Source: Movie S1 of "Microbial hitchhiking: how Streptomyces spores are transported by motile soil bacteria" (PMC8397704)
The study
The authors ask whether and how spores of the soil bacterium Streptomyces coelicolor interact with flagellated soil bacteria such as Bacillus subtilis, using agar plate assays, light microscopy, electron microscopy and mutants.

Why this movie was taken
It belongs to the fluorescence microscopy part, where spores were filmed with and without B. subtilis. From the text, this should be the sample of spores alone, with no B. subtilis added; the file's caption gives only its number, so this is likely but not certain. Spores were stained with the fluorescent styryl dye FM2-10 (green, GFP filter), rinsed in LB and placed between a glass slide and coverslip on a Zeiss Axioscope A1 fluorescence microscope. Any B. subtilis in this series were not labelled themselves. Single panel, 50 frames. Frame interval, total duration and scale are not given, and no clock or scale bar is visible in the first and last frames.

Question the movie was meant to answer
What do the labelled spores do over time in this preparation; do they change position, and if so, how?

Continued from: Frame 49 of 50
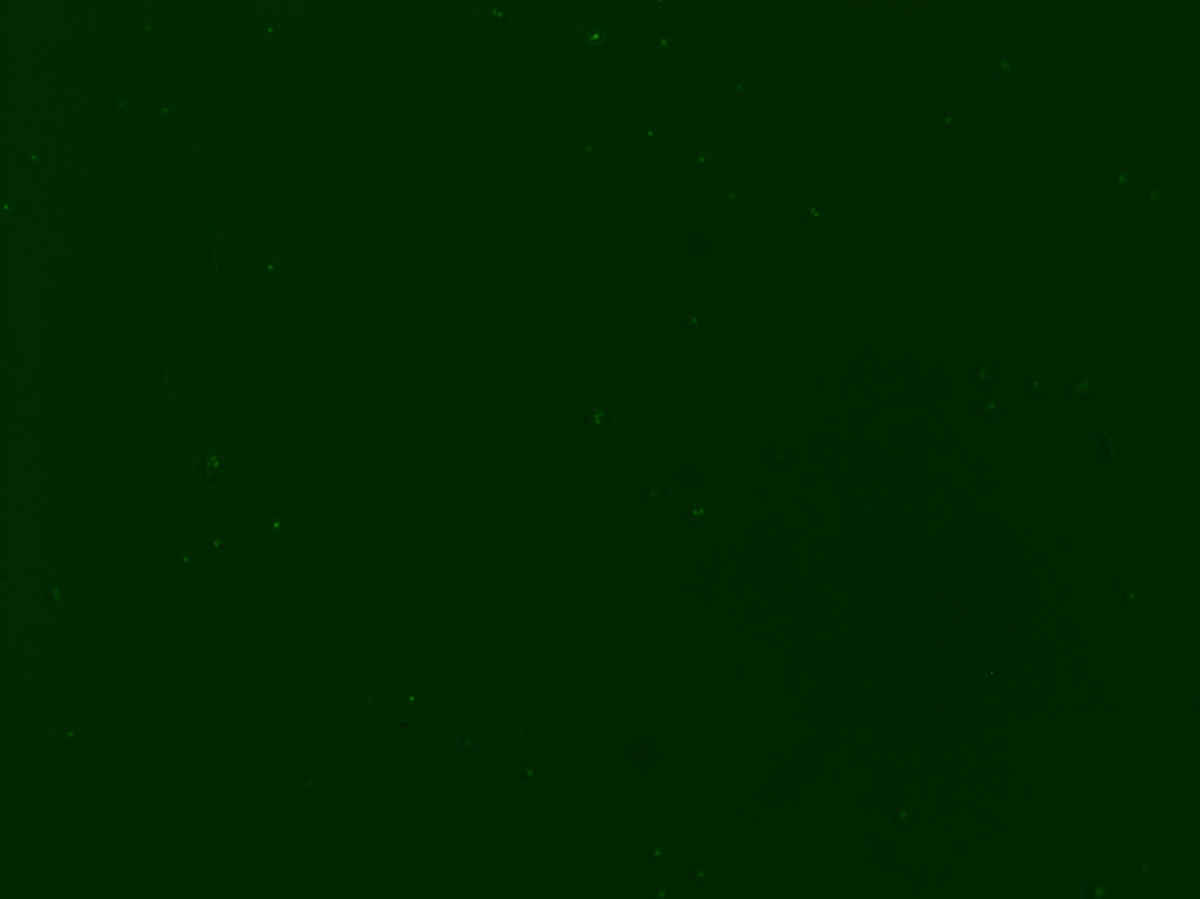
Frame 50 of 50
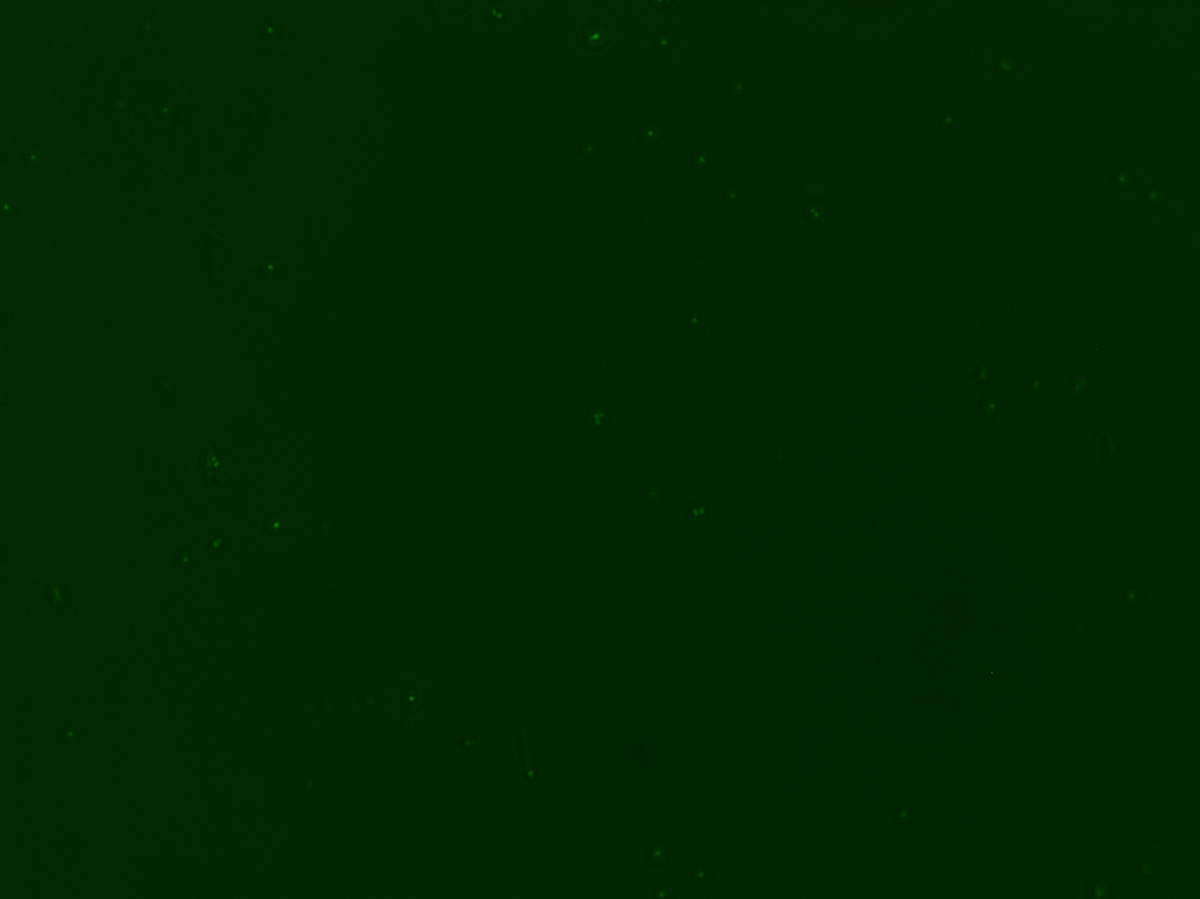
The spores end the movie as they spent most of it, at rest. Over this single step, the attached singles, pairs and clusters keep their positions and spacing. The recent arrival near the lower edge also stays put with its rod still leading away from it at the same angle, so the two now seem to be held on the glass as one unit.

Only loosely held or free bodies change. The small dark body below the isolated bright spore has all but vanished, probably because it left focus. The tethered labelled body at right swings by about 25 degrees in this one step without leaving its place.

For the movie's question, spores change position here only by short, irregular drifting and tumbling, and several then stop, probably by sticking to the glass. This fits passive, non-flagellated cells and a spores-only baseline. The few unidentified rods, one of them apparently joined to a spore, and the unknown frame interval leave some doubt.

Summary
Streptomyces coelicolor spores have no flagella, so in liquid they can only diffuse, settle, stick or be carried. Frame numbers are the only clock here. Most FM2-10-labelled spores, including pairs and the central cluster, stayed within about a quarter of a spore width from frame 1 to frame 50 once shared drift is removed, so they are probably stuck to the glass. A smaller population was free at first. By frame 13 a pair, a small group and several single spores had come into focus and stopped, as expected from settling and adhesion. Only two more arrivals followed, a dim point by frame 39 and a spore with a rod at frame 45. The elongated body at right stopped travelling at about frame 12 but kept swinging to the end, so it is tethered at one end.

Many dark bodies were probably spores out of focus: several were dark first and bright once in focus. The rod with a blob seen from frame 1 can be followed to frame 50 as one object, a labelled spore with a thin rod leading away from it.

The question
Most labelled spores do not change position. The few free ones move irregularly: two small wandering bodies stepped about two spore widths per frame, with no link between one step's direction and the next, and their mean squared displacement grew roughly in proportion to time. That is the signature of diffusion. No spore makes a sustained, directed run. Frames 1–14 show arrival best; comparing frames 14, 28, 42 and 50 shows lasting rest.

The answer is clear for the attached spores and good for the free ones, although the interval is unknown and depth is not measured. The few rods here contrast with another movie of the series (Movie S2), where well over a hundred crowd the field. This supports a spores-only sample, but the rods present remain unidentified.

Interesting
First, a labelled spore tumbles with a thin rod and settles with it, and the labelled body at right also had a rod beside it until about frame 12, when the two parted. Spores can apparently accompany a rod without being transported. Confidence is high that the first pair moved together, and low about what the rod is: hyphal fragment, germ tube or stray bacterium. Labelling bacteria separately and imaging faster, with phase contrast, would test it.

Second, adhesion appears one-way and front-loaded: about eight bodies arrived by frame 13, two later, and no attached spore left. This suggests a limited suspended pool settling out after mounting. Confidence is moderate for retention and low for the cause. Chaplins make spores hydrophobic and rodlins form a further layer (PMC5618241), but clean glass is hydrophilic, and in Streptomyces a surface polysaccharide is required for sticking to hydrophilic surfaces (PMC5972031). Mutants in each, on coated and uncoated glass under controlled flow, would separate these.

Third, some spores travel as pairs or groups, including a pair and a small group that came into focus by frame 7. Incomplete chain separation or coat-to-coat adhesion could make groups the dispersal unit. Confidence is high for grouping and low for the cause. Electron microscopy, or mixing two differently labelled spore batches, would separate these explanations.

